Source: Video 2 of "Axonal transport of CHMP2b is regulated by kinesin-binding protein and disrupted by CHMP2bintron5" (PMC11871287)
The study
The authors use live imaging of cultured rat hippocampal neurons to characterise how CHMP2b, a protein involved in forming multivesicular bodies for endolysosomal degradation, behaves in axons, and compare the normal protein with a dementia-linked mutant.

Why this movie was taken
It is the drug-treated half of a pair; Video 1 is the vehicle (DMSO) control. Neurons at 14 days in vitro express normal (wild-type) CHMP2b tagged with EGFP and were treated for 2 h with bicuculline and 4-aminopyridine (BIC/4AP) to elicit neuronal firing. Single greyscale panel, spinning-disk confocal, 60X; bright signal is EGFP-CHMP2b, and the paper treats puncta as CHMP2b vesicles. Axons were imaged about 100-300 µm from the soma; the frames do not mark which end faces the cell body. One frame every 4 s for 4 min; the printed clock (min:s) runs 00:00 to 04:00. No scale bar is visible in the first and last frames.

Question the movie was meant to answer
How do EGFP-CHMP2b puncta behave along the axon after 2 h of BIC/4AP, which of them move, if any, and in what manner?

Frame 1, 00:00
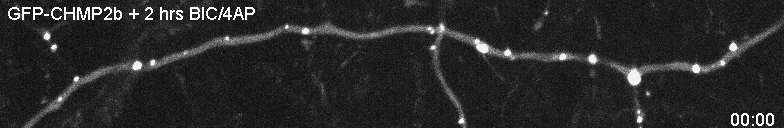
This axon belongs to a cultured hippocampal neuron, and it carries EGFP-CHMP2b in two pools: a diffuse, probably cytosolic pool that faintly fills the shaft, and bright puncta that the authors treat as CHMP2b vesicles. CHMP2b is an ESCRT-III subunit. In other work, ESCRT-III subunits are recruited from the cytosol and polymerise on endosomal membrane, where, with the ATPase VPS4, they pinch cargo-laden vesicles into the lumen to form multivesicular bodies. In axons generally, kinesins carry organelles outward along microtubules and dynein returns them, delivering degradative cargo toward lysosomes near the soma.

Bicuculline blocks GABA-A inhibition and 4AP blocks potassium channels, so two hours of both should have driven sustained firing, which may increase demand for turnover of synaptic vesicle proteins. The movie asks whether CHMP2b vesicles then travel, and how.

At this starting point the axon already holds well over a dozen puncta, unevenly spaced and ranging from faint specks to large bodies, which could be big endosomes, clusters or overexpression aggregates. Several sit at or near the branch point, and the largest lies where a thin process meets the shaft, perhaps a branch or bouton. One frame cannot separate parked from moving puncta, and without a marked soma, any direction would be ambiguous.

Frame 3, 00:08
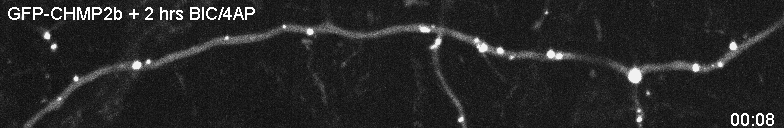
Some CHMP2b vesicles are now clearly travelling while most stay parked, so this axon holds mobile and stationary populations side by side. Between the branch point and the largest body, a bright punctum runs toward the branch point, overlaps a smaller, nearly stationary one at 00:04, and emerges on its far side by 00:08. The two separate again with their sizes preserved, so passing is likelier than fusion. A run this long and one-way in 8 s points to a microtubule motor rather than diffusion, but dynein and kinesin cannot be told apart without knowing where the soma lies.

At the junction, CHMP2b vesicles leave by two routes. Bright signal spans the branch point at 00:04; by 00:08 part of it lies farther along the main shaft, and a bright vesicle has entered the side branch, where it touches a dimmer parked punctum. So the axon delivers CHMP2b into its collateral as well as along its trunk, although 4 s sampling leaves uncertain which junction punctum took which route.

Closer to the largest body, another punctum edges toward the branch point, leaving a fainter one behind. The largest body itself stays put. Whether firing drives this motion needs the DMSO control.

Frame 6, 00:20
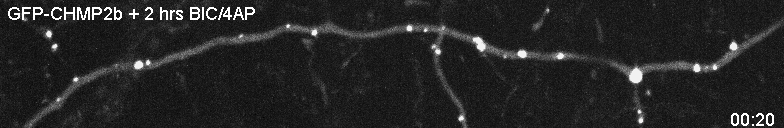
The CHMP2b vesicles are moving in runs broken by pauses, so "mobile" and "parked" are partly states that one vesicle switches between. The bright runner covers a long stretch toward the branch point by 00:12, then stays almost fixed through 00:20, while the smaller vesicle it passed holds its place, which supports passing over fusion. The vesicle ahead of it reaches the cluster near the branch point in the same 4 s and stays there; the crowded signal cannot separate docking from fusion. At the junction, a bright vesicle leaves a fainter neighbour behind, continues past the branch point along the shaft, then slows. The vesicle that entered the side branch slips past the parked punctum there by 00:12 and stops just beyond it, again with both resolved.

Farther along the shaft, a faint vesicle creeps the opposite way, toward the branch point, beyond the slight drift of its neighbours. This axon therefore carries CHMP2b in both directions, probably using opposing motors. Abrupt stops could reflect motor detachment, motor competition or tethering at a bouton; nothing here distinguishes these. The largest body remains parked.

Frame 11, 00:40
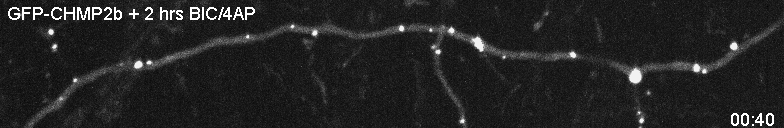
The CHMP2b cluster beside the branch point behaves like a stopover, taking in one vesicle while releasing another. The paused runner restarts, covers most of its remaining distance by 00:28 and is lost in the cluster at 00:32. A smaller vesicle is already separating from the cluster's far side at 00:24, before the runner arrives, then jumps nearly to the branch point by 00:36 and stops. It is probably not the runner, but could be the vesicle that docked earlier, which would favour temporary docking over fusion. Whether the runner has fused or merely overlaps the cluster remains open.

The smaller vesicle that the runner passed creeps steadily the opposite way, toward the stationary largest body. Past the branch point, a bright vesicle resumes moving away while its faint neighbour edges back. Since nearby parked vesicles hold still, these are not shared drift; opposing motors probably act on individual vesicles.

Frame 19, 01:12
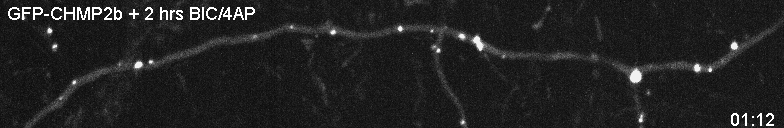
The vesicle released by the cluster now reverses, showing that a single CHMP2b vesicle can travel both ways along the axon. It crosses the branch point and overlaps a small parked vesicle at 00:48-00:52, then heads back from 00:56, recrosses the branch point and nears the cluster by 01:12, faster late in the return. Opposing motors on one vesicle, or attachment to differently oriented microtubules, could produce this.

The small vesicle shifts briefly with it, then largely settles back as they separate by 01:08. That argues against lasting fusion and hints at a transient tether, though overlap could exaggerate the shift.

Beyond the branch point, a bright vesicle approaches in steps while the fainter one creeps steadily the same way. Between the cluster and the largest body, another edges toward that body, then by 01:12 only a dim spot lies ahead, so fast motion or defocus may have blurred it. The large bodies remain parked, excluding shared drift.

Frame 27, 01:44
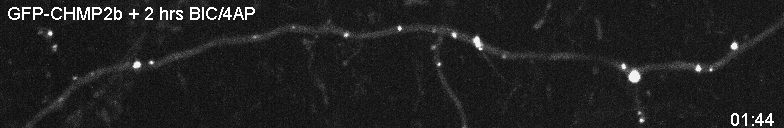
The vesicle that returned toward the cluster hesitates beside it and has not re-entered it by 01:44. It nears the cluster until about 01:24, turns back toward the branch point through 01:40, then edges toward the cluster again by 01:44. These short, repeated reversals suggest opposing motors with neither dominating, or a loose tether; neither can be seen directly.

The vesicle that had entered the side branch, parked just inside it since 00:12, now restarts. It moves steadily deeper from about 01:20 until 01:32, then parks again, so its delivery into the branch comes in two moves separated by a pause of about a minute.

The dim spot between the cluster and the largest body creeps toward that body, speeds up after 01:32, and stops beside it by 01:40, now bright. The shaft is also dimmest where the spot was faint, which favours a stretch lying out of focus over loss of CHMP2b. It remains separate at 01:44, so this is an approach, not fusion.

Beyond the branch point, the bright vesicle slows and parks by about 01:40. Farther out, past the large bright vesicle there, a faint one slips away between about 01:20 and 01:40. In the process below the largest body, two puncta resolve again; both were present at the start, so this is not fission.

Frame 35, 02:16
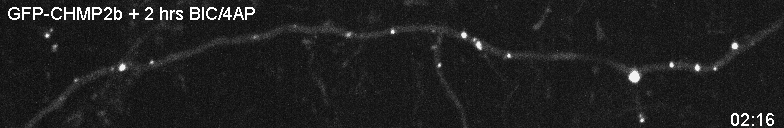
The cluster is a dynamic meeting point: one CHMP2b vesicle enters and two leave in opposite directions. The hesitating vesicle returns to the cluster, merging with its signal by 01:56. From 02:00 a bright vesicle separates toward the branch point and halts by 02:04; it may be the runner that docked earlier. Meanwhile a smaller vesicle emerges on the far side, runs toward the largest body, passes a faint parked spot and slows by 02:16. It could be the vesicle that just entered, passing through. The cluster loses about a third of its signal within 8 s as they leave, far faster than its parked neighbours fade. These exits favour reversible docking over permanent fusion, although content exchange or fission remains possible.

The small vesicle beside the largest body similarly disappears into its glare, and a similar one emerges beyond it at 02:08 and is travelling away by 02:12, probably having passed. The largest body itself stays put, perhaps too large or too tethered to move.

Far past the branch point, a large bright vesicle creeps away, then speeds up after 02:04, so size alone does not bar transport. The faint vesicle that had gone ahead of it reverses and runs back to meet it by 02:16, so oppositely directed carriers share the same stretch of axon.

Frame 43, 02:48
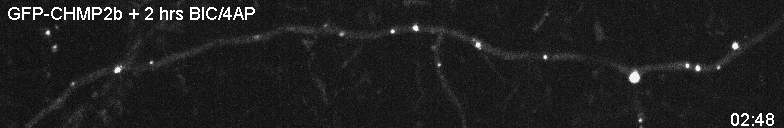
The large CHMP2b vesicle that left the cluster now makes a long run through the branch point and stays on the main shaft. It restarts after 02:16, crosses the junction between 02:28 and 02:32, and has parked by 02:44, just short of a smaller, nearly stationary vesicle. Such a one-way run by so bright a vesicle is what motor-driven transport along microtubules would produce, and the junction does not trap it.

The smaller vesicle released from the cluster travels the opposite way, toward the largest body, but slows after 02:32 and has almost stopped by 02:48. The one beyond the largest body likewise runs until about 02:28, then halts beside a parked vesicle. The two remain resolved, so this could be tethering or chance pausing, but not visible fusion.

Farther past the branch point, the vesicle that had approached the branch point and parked at 01:40 reverses, setting off away from it after 02:36. It had rested for about a minute, so a parked vesicle can still change direction and is not permanently anchored. The large one beyond takes a short step the same way. A spot between them holds still, excluding shared drift.

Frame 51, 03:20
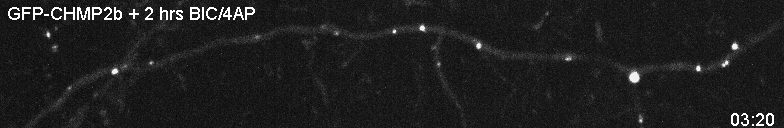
The small CHMP2b vesicle beyond the largest body now passes its parked neighbour, which supports a temporary pause over fusion. After halting beside it since about 02:28, the vesicle closes the gap, overlaps it at 03:00-03:04 and emerges on the far side by 03:08. It then runs to the next small vesicle, overlaps that one by 03:16 and is resolved beside it at 03:20. The first neighbour stays in place with its size preserved, so a loose tether or traffic obstruction probably held the traveller until a motor pulled it through, although material exchange cannot be excluded.

The stalled vesicle between the cluster and the largest body likewise restarts after 03:04 in its original direction.

Past the branch point, the large vesicle that parked there creeps back toward the junction. The big vesicle farther along edges the opposite way after 03:08, while a faint spot near it holds still. These slow, opposed movements exclude shared drift and suggest balanced motor pulling or drag.

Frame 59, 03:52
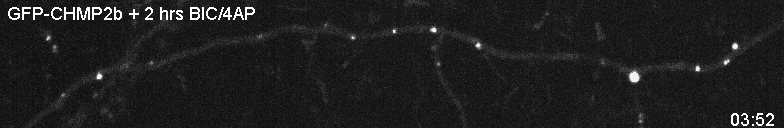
Two neighbouring CHMP2b vesicles beyond the largest body meet repeatedly without visibly fusing. They merge into one spot at 03:24-03:32, resolve again by 03:36, sit farther apart at 03:48 and draw together by 03:52. A loose tether or opposing pulls could keep them close; brief membrane contact with exchange cannot be excluded.

Past the branch point, the large vesicle keeps creeping back and has nearly reached the junction, so its earlier stop was a pause before reversal. A small vesicle farther out heads the same way, speeding up after 03:40, while the spot between them stays parked. The big vesicle farthest out does the opposite, moving away until about 03:32 and then stalling, with a fainter vesicle inching away ahead of it.

The vesicle between the cluster and the largest body advances toward that body but dims, leaving only a faint spot ahead by 03:52; defocus, as before, is likelier than CHMP2b loss. The cluster and largest body hold still, so the bidirectional traffic remains vesicle-specific.

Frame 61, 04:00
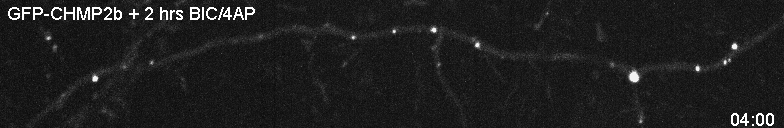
At the end of the movie, the axon still carries CHMP2b vesicles both ways while most stay parked. The big vesicle farthest past the branch point, stalled since about 03:32, holds until 03:56 and then makes a small step farther away by 04:00. Smaller spots behind it stay put, so a motor may have re-engaged, although one short step could also be jitter. The faint vesicle between the cluster and the largest body creeps steadily toward that body and remains visible, supporting defocus over CHMP2b loss.

The two neighbours beyond the largest body are resolved again at 03:56 and 04:00, which argues against lasting fusion. The large vesicle stops at the junction, while the small one farther out only jitters. The diffuse pool has faded along the whole shaft to roughly a quarter of its starting signal, and parked vesicles have dimmed too, so bleaching rather than CHMP2b leaving the axon probably explains it.

Over four minutes, roughly half of the twenty or so clearly resolved CHMP2b vesicles relocated at some point, in saltatory, bidirectional runs with pauses and some reversals, while the largest body never travelled. This fits opposing motors on endosomal carriers, but whether firing increased the traffic or biased its direction needs the DMSO control and a known soma position.

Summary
This axon carries EGFP-CHMP2b as a diffuse pool and as discrete vesicles, probably endosomal. At any moment most vesicles are parked or jittering, yet roughly half of the twenty or so clearly resolved ones relocate at some point, in runs broken by pauses and in both directions. One vesicle ran toward the branch point at 00:00-00:12, paused, then joined the cluster there by 00:32. Another left that cluster, crossed the branch point, reversed from 00:56 and re-entered the cluster by 01:56. The cluster then released a large vesicle, which ran through the junction by 02:32, parked, and crept back to it by 04:00. A smaller vesicle left in the opposite direction. One entered the side branch from the junction (00:04-00:12), parked, and moved deeper at 01:20-01:32. Others passed parked neighbours, apparently without fusing. The big vesicle farthest past the branch point advanced in steps, mainly between 02:04 and 03:32, while the largest body never travelled. Microtubule motors, probably kinesin and dynein, best explain the long runs; loose tethering or motor competition could explain the pauses. Neither motors nor tethers are visible. The steady fading of the diffuse pool is probably bleaching.

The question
After 2 h of BIC/4AP, roughly half of the resolved CHMP2b puncta move at some time, in stop-and-go, bidirectional runs, some with reversals, while the others stay parked. The clearest evidence is the run at 00:00-00:12, the reversal at 00:52-01:12, the junction crossing at 02:28-02:32 and the passing event at 03:00-03:08. Opposed movements beside stationary puncta exclude shared drift. The movie answers how puncta behave in this axon clearly, but the wider question only partly. The paired DMSO movie also shows a few runs, pauses and a reversal among many stationary puncta, so this style of motion is not unique to firing; whether firing makes it commoner needs many axons. In related work, 2 h of BIC/4AP raised the fraction of moving vesicles carrying the ESCRT-0 protein Hrs without significantly changing their speed (PMC9152131). With the soma unmarked, the movie also cannot separate anterograde from retrograde traffic. Sampling every 4 s leaves some identities uncertain.

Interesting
1. The cluster beside the branch point takes in and releases vesicles. It loses about a third of its signal within 8 s when two leave (01:56-02:04), and by 03:20 it has dimmed more than bleaching of parked neighbours explains. It could be a docking site or a sorting endosome. Exchange is fairly certain; its nature is not. Photoconverting single vesicles, with endosomal and presynaptic markers, would separate passage from fusion.

2. Size alone does not set mobility: large vesicles travel (02:16-02:44 and, farther out, 02:04-03:32), while the largest body stays put. That body could be a tethered endosome, a bouton-associated cluster or an overexpression aggregate. Several puncta also keep their CHMP2b for the whole four minutes, whereas other ESCRT-III subunits come and go quickly on endosomes in human cells (PMC6062606); whether this marks a stable coat, repeated recruitment or overexpression is a guess. Endogenously tagged CHMP2b, lysosomal markers and correlative electron microscopy would help.

3. Vesicles stall beside parked neighbours, then pass or separate (02:28-03:08, 03:24-04:00), and one parked for about a minute later reversed (01:40-02:48). This could reflect transient tethering, obstruction or brief membrane contact. Pausing is well supported; contact is not resolved. Faster two-colour imaging with microtubule and presynaptic markers could test whether pauses recur at fixed sites, and super-resolution could test contact.

